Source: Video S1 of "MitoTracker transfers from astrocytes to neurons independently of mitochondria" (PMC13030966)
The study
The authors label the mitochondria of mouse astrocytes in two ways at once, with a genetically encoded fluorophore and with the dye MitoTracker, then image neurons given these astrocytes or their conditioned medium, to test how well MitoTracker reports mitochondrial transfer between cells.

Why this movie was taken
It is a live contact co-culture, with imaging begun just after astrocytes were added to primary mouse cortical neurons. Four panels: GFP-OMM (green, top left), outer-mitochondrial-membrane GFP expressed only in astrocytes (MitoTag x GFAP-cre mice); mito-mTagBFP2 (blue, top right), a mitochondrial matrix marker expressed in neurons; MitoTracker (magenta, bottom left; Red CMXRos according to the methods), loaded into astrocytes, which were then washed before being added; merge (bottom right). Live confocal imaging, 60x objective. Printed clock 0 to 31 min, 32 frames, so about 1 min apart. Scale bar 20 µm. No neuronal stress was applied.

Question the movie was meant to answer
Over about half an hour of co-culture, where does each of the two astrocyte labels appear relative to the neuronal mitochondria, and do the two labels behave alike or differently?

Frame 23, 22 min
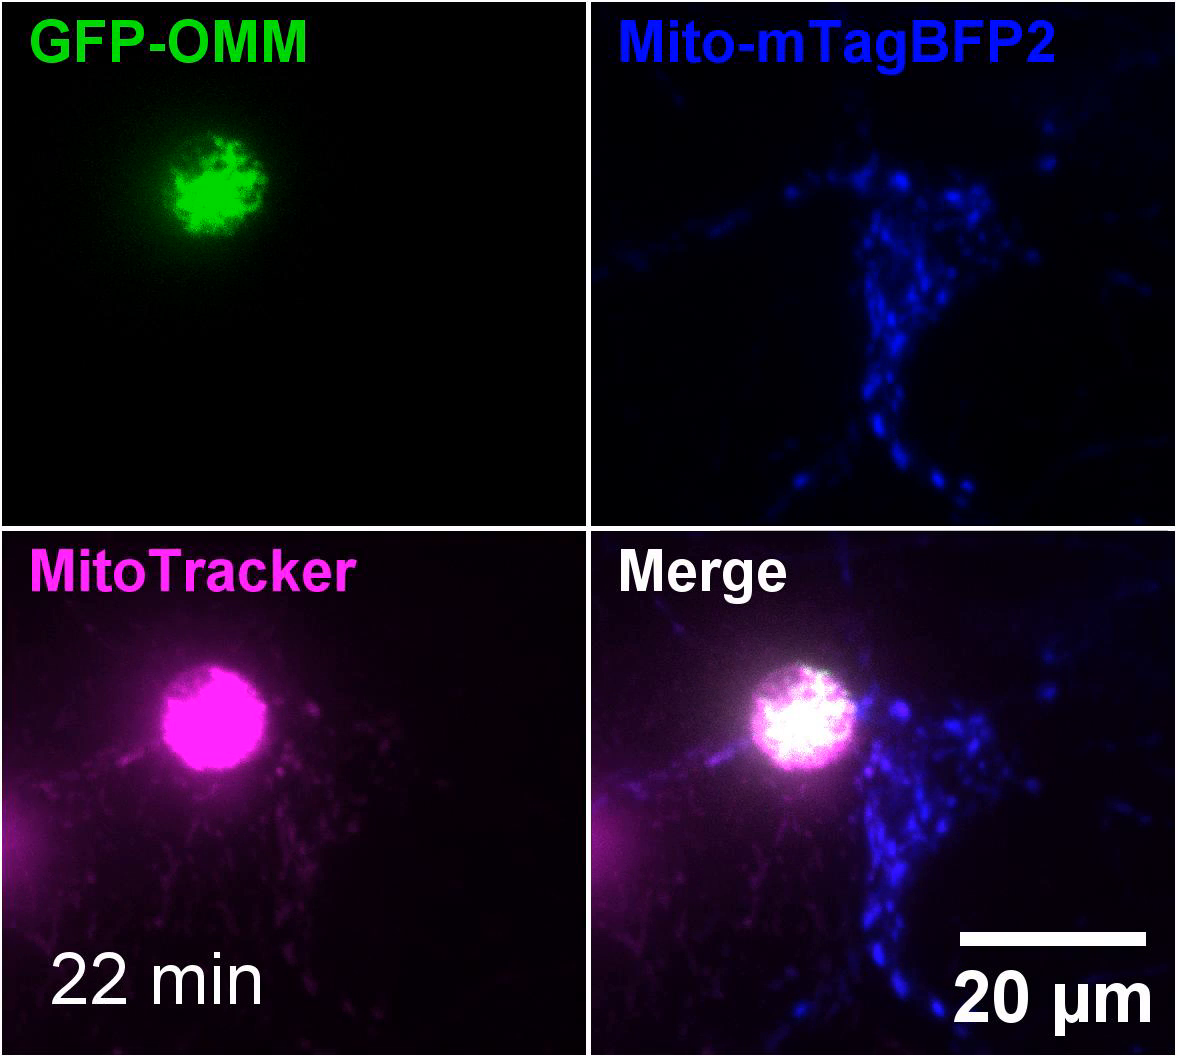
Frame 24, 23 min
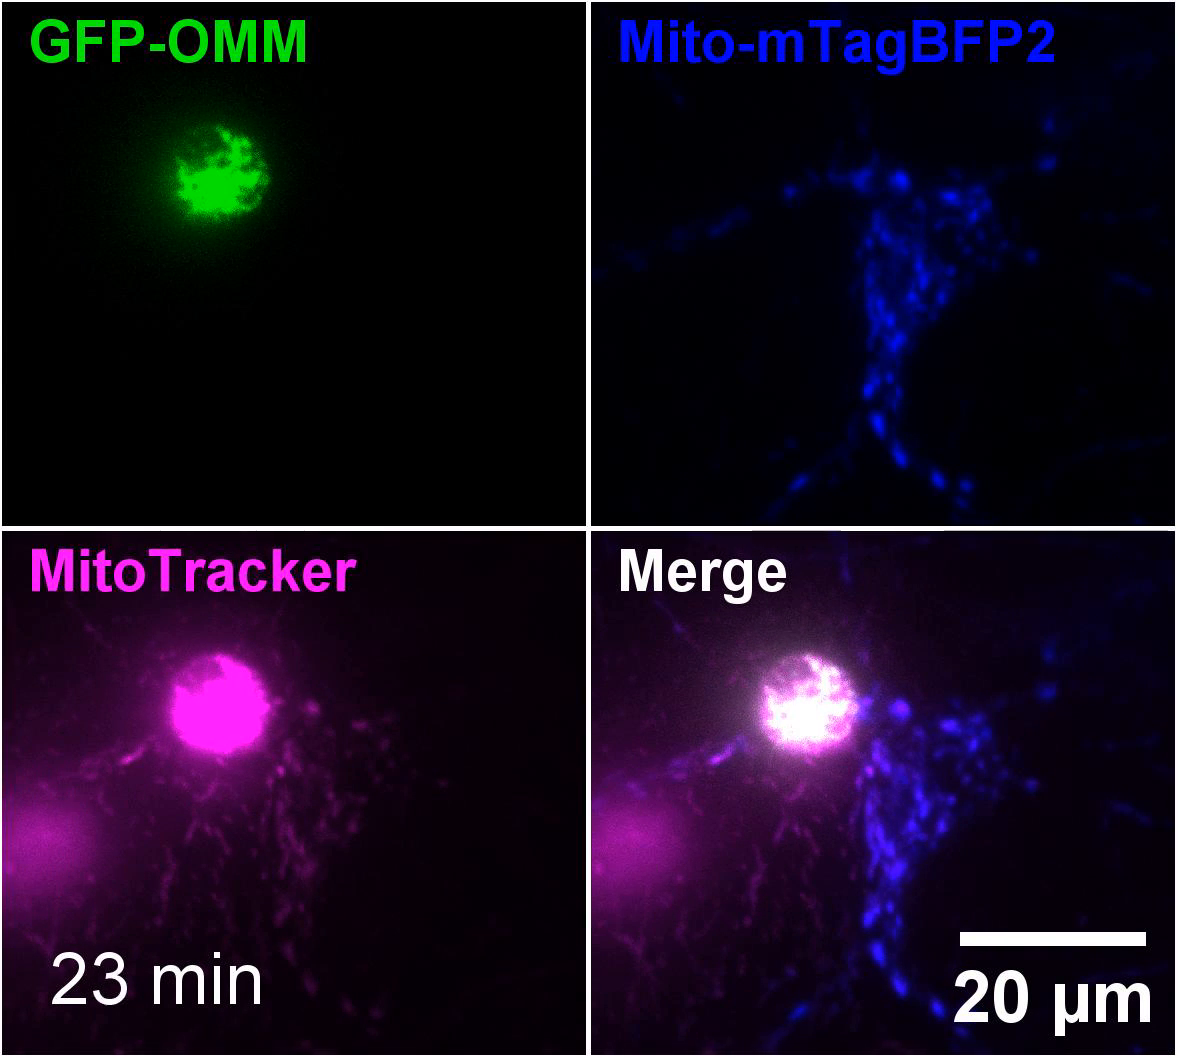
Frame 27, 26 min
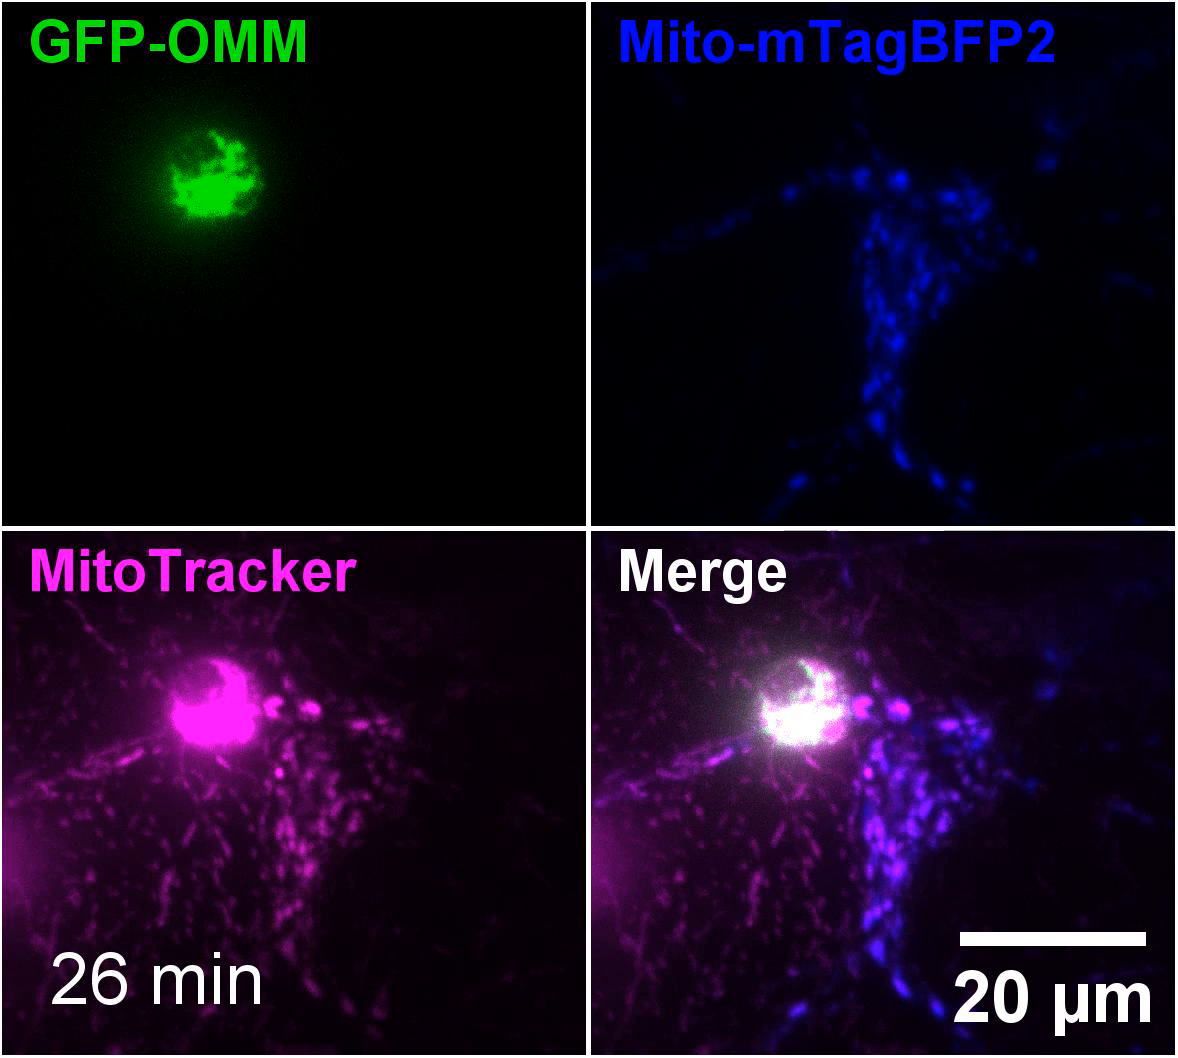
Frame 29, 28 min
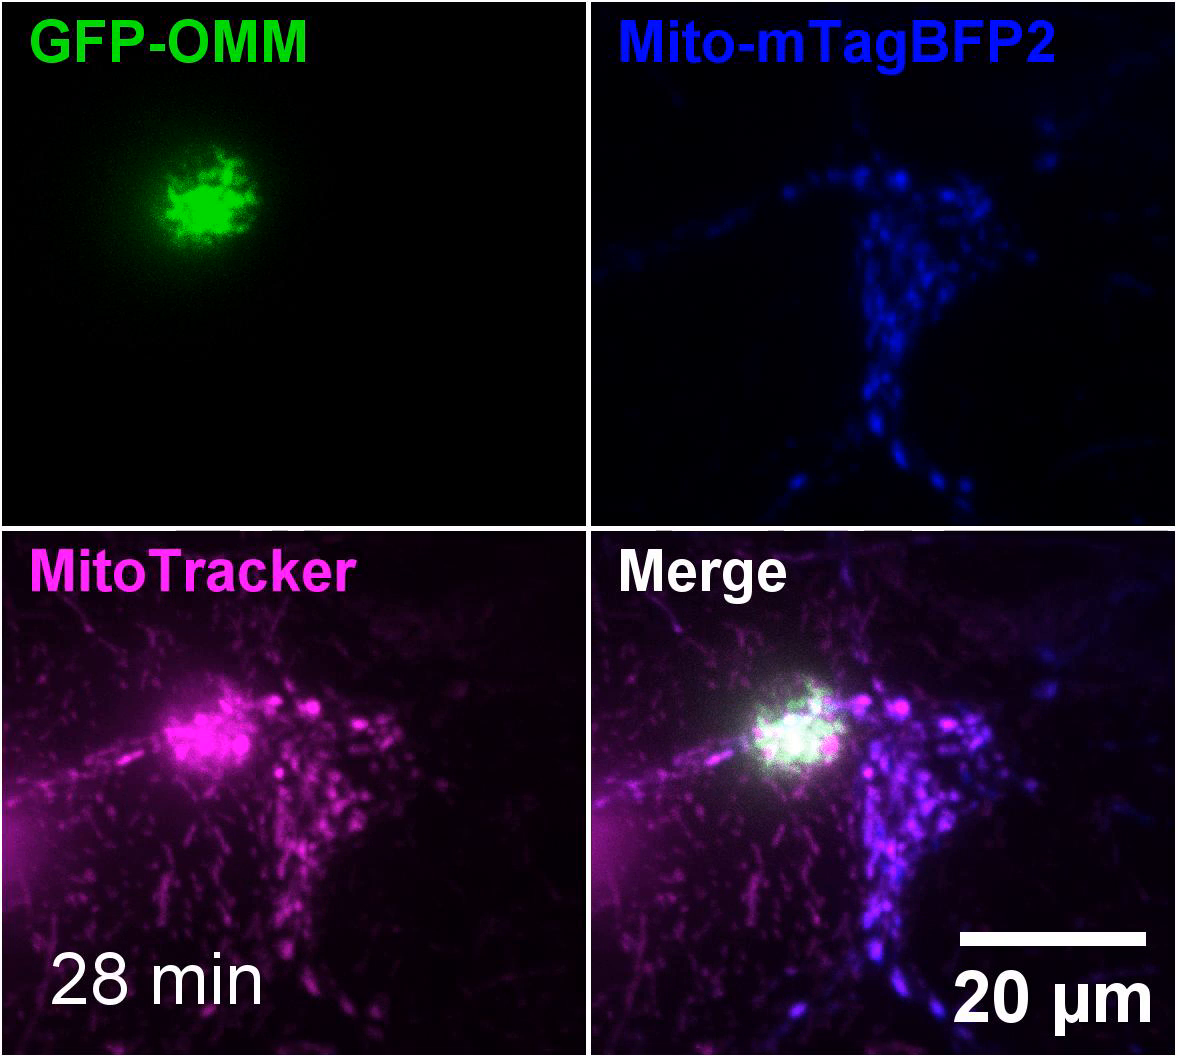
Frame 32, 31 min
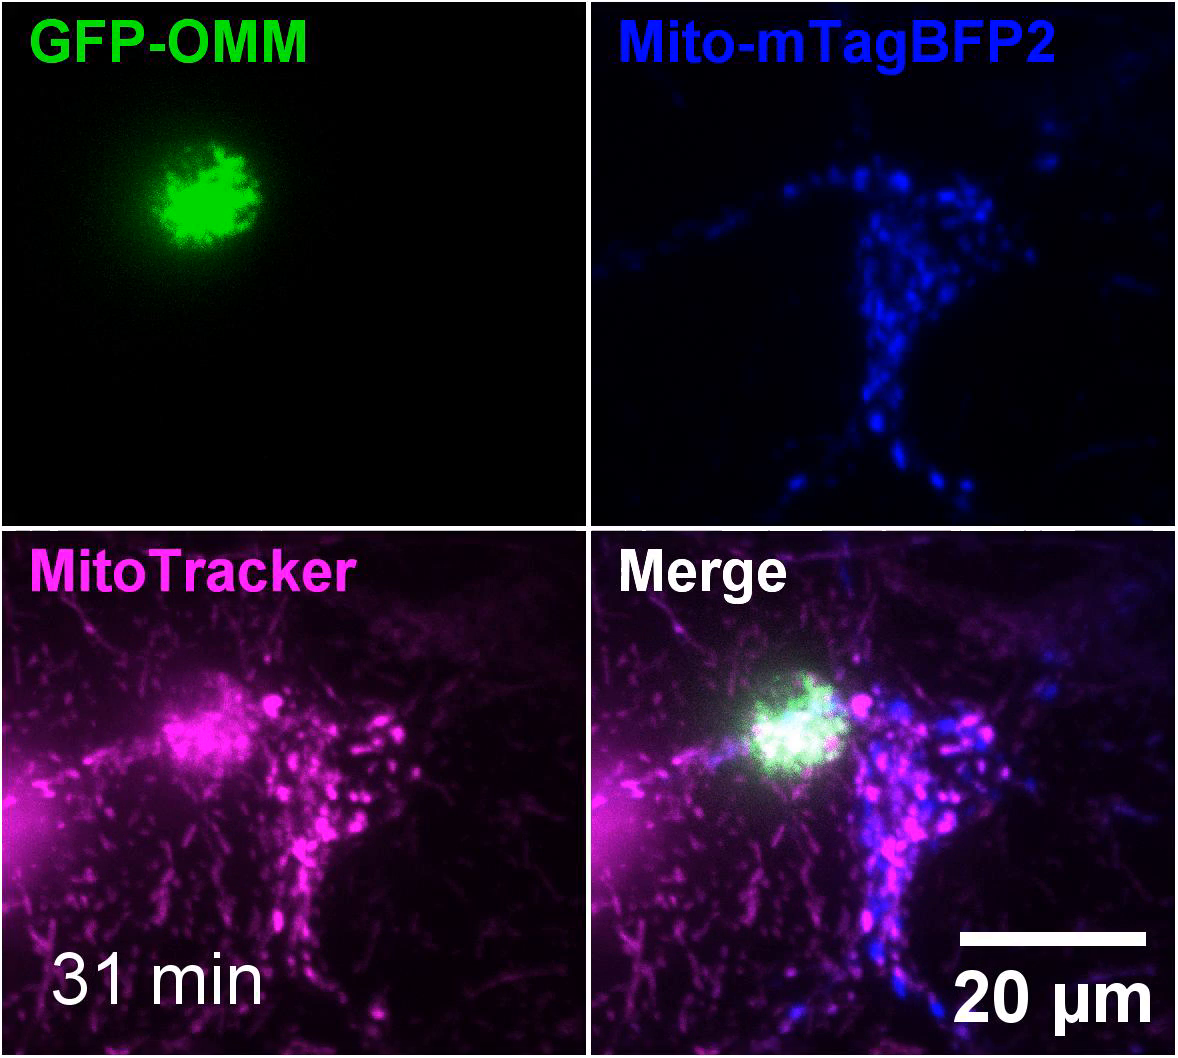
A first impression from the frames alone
The donor empties of MitoTracker while keeping GFP-OMM, and ends dimmer than many of the recipient's mitochondria. Seen: astrocyte MitoTracker goes from a saturated mass at 26 min to granules at 28 min and a dim patch at 30 min. Its GFP-OMM pattern stays nearly the same and the cell stays in place from 27 min. By 30 min many neuronal mitochondria are brighter in dye than the astrocyte's. Known: CMXRos is expected to be retained partly by thiol binding, so such fast loss is surprising. Inference: much of the dye was held by potential alone. Donor mitochondria may depolarise while neuronal ones stay polarised and concentrate the released dye. An endpoint image could then show a bright recipient and a poorly stained donor, inverting the usual reading. Bleaching of the donor or dye unquenching could contribute, and saturation hides when the loss began.

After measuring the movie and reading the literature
One astrocyte loses mitochondrial dye, keeps GFP
In one live co-culture, the one astrocyte that could be followed (1 of 1) lost much of its MitoTracker signal over about five minutes while its genetically encoded mitochondrial label stayed, as mitochondria of neighbouring cells gained dye; the cause was not tested.

The tests that would settle the cause are missing: a fixed dye-loaded donor, a low-light arm, a potential or viability reporter, and an unsaturated stack. What follows is one donor in one movie.

That donor (1 of 1 trackable) does lose MitoTracker while keeping GFP-OMM. Its core is clipped, so I used unclipped light. Dye in the low-GFP void falls from 203 at 22 min to 76 at 30 min, with GFP there 70 to 64. The out-of-focus dye halo falls from 50 at 24 min to 19 at 30 min, while the GFP halo goes from 27 to 24. The ratio stayed at 1.44-1.99 in all 23 frames before, then reached 0.80. After re-registration, the GFP pattern at 30 min correlates at 0.96 with that at 26 min. An earlier version of this ratio dipped at 16 min because the cell moved between channels; the corrected one does not. Depending on the measure the loss is 32 to 61%.

The first reader's wording needs narrowing. The donor is not empty, and at 30 min only 13% of neuronal mitochondrial pixels exceed its median. The last frame cannot be used, because all channels jump.

A spread of dye through the cell body before the loss is suggested, not shown. The dye-to-GFP area is raised at 19-24 min, but GFP fading contributes and up to 2 of 15 earlier frames match it. Fig. 1C shows a similar disc in one other donor.

Neighbouring mitochondria brighten fastest at 22-26 min and then slow, which fits release and uptake. Their gain begins near 17 min, before the measurable loss, so the late fall is not needed to start transfer. Steady bleaching fits poorly, since the change is abrupt and specific to dye, but it is not excluded. Lost mitochondrial potential, light damage, handling stress and pump efflux are untested triggers or routes.

The source paper reports transfer, not donor loss. Its stills are mixed: 2 of 4 donors in Fig. 1D look dye-poor, but 3 of 3 in Fig. 1E keep dye, as does the astrocyte in Fig. 2A at 48 h. This is therefore not a general fate. The nearest independent paper describes dye passing without mitochondria and donors that give dye without showing it. What remains new is the timing in one donor. It is a caution for using dye alone to identify donors.

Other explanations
1. Photobleaching of donor dye (about 15% as main cause). For: repeated light, BFP fades, early dye and GFP halos fall together. Against: the late fall is abrupt and dye-specific; recipient dye rises in the same light. The second dyed cell's edge strip rises 81 to 106 in frames 27-31, weak because it is out of focus, cut by the frame and near-zero in GFP. A fixed-donor control could not be run.

2. Focus or movement (about 5%). Against: GFP pattern and halo kept, neuron sharpness flat at 0.312-0.326. For: the donor moves, and earlier metrics were motion-sensitive.

3. Display scaling (under 5% for frames 27-31). GFP flat, BFP smooth; frame 32 does show a jump.

4. Unquenching followed by loss. Cannot be separated by these pixels; it would alter the apparent spread, not remove the final fall.

5. Donor damage or death as trigger (about 20%). For: freshly trypsinised, round, illuminated cell. Against: GFP mitochondria keep their pattern. CellTracker was loaded but its channel is not in this movie, so membrane integrity is untested.

6. P-glycoprotein efflux without depolarisation (about 30%). CMXRos is a substrate in cancer lines, and the authors propose it; untested here.

Rivals 5 and 6 are triggers or routes within efflux, so they overlap with the main explanation.

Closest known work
- PMC13030966 (source, opened): nearest for the setting. Same: dye moves to neurons without GFP mitochondria. Left as new: the timing of one donor's dye loss; its Fig. 1D already shows dye-poor GFP+ donors without comment.
- PMC10917768 (passages opened): nearest independent paper. Same: MitoTracker Red and TMRE pass from mito-GFP donors without matching organelle transfer; TMRE escapes to cytosol when potential drops and passes from red cells that show no signal themselves. Differs: there contact-dependent; no time course of one donor losing CMXRos in the passages read.
- PMC6009383 (abstract only): laser light on CMXRos-loaded mitochondria leads to loss of potential in non-irradiated mitochondria of the cell. Differs: no dye transfer.
- PMC5867146 (passages opened): CMXRos is a P-glycoprotein substrate. Differs: cancer lines, no release to neighbours.
- PMC11083894 (passages opened): says CMXRos keeps its signal after potential loss through thiol binding, the expectation this donor departs from if its potential fell; signal stable on repeated spinning-disk imaging.
- PMC10627182 (passages opened): a potential dye during FCCP, not CMXRos.
- PMC12213397 (seen in search only): P-glycoprotein skews mitochondrial dyes in T cells.

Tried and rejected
- Clipped donor core as the measure of loss: only a lower bound.
- Halo about the GFP centre: motion artefact at frame 17; replaced by each channel's own centre.
- My earlier statement that the dye halo has no sustained fall over frames 3-22: withdrawn. It falls early together with GFP; what holds steady is the dye/GFP ratio.
- Spread before loss as firm evidence: downgraded, since 0-2 of 15 earlier frames match it by threshold and GFP fading helps produce it.
- Frame 32 as endpoint: rejected, all channels jump.
- Neurite beneath the donor as the whole explanation: donor pixels with little BFP fall too; dye at frame 31 correlates more with GFP (0.56) than BFP (0.36).
- Second dyed cell as a clean bleaching control: rejected as too out of focus.
- Conditioned-medium movie as a control: no live donor. Its brightest particle dims from 58 at peak to 39 at the end, and the other from 76 to 37, so some slow dimming occurs there also.
- Donor loss as a general fate: rejected by Figs 1E and 2A.
- Literature searches for a donor dye-loss time course in co-culture found none.

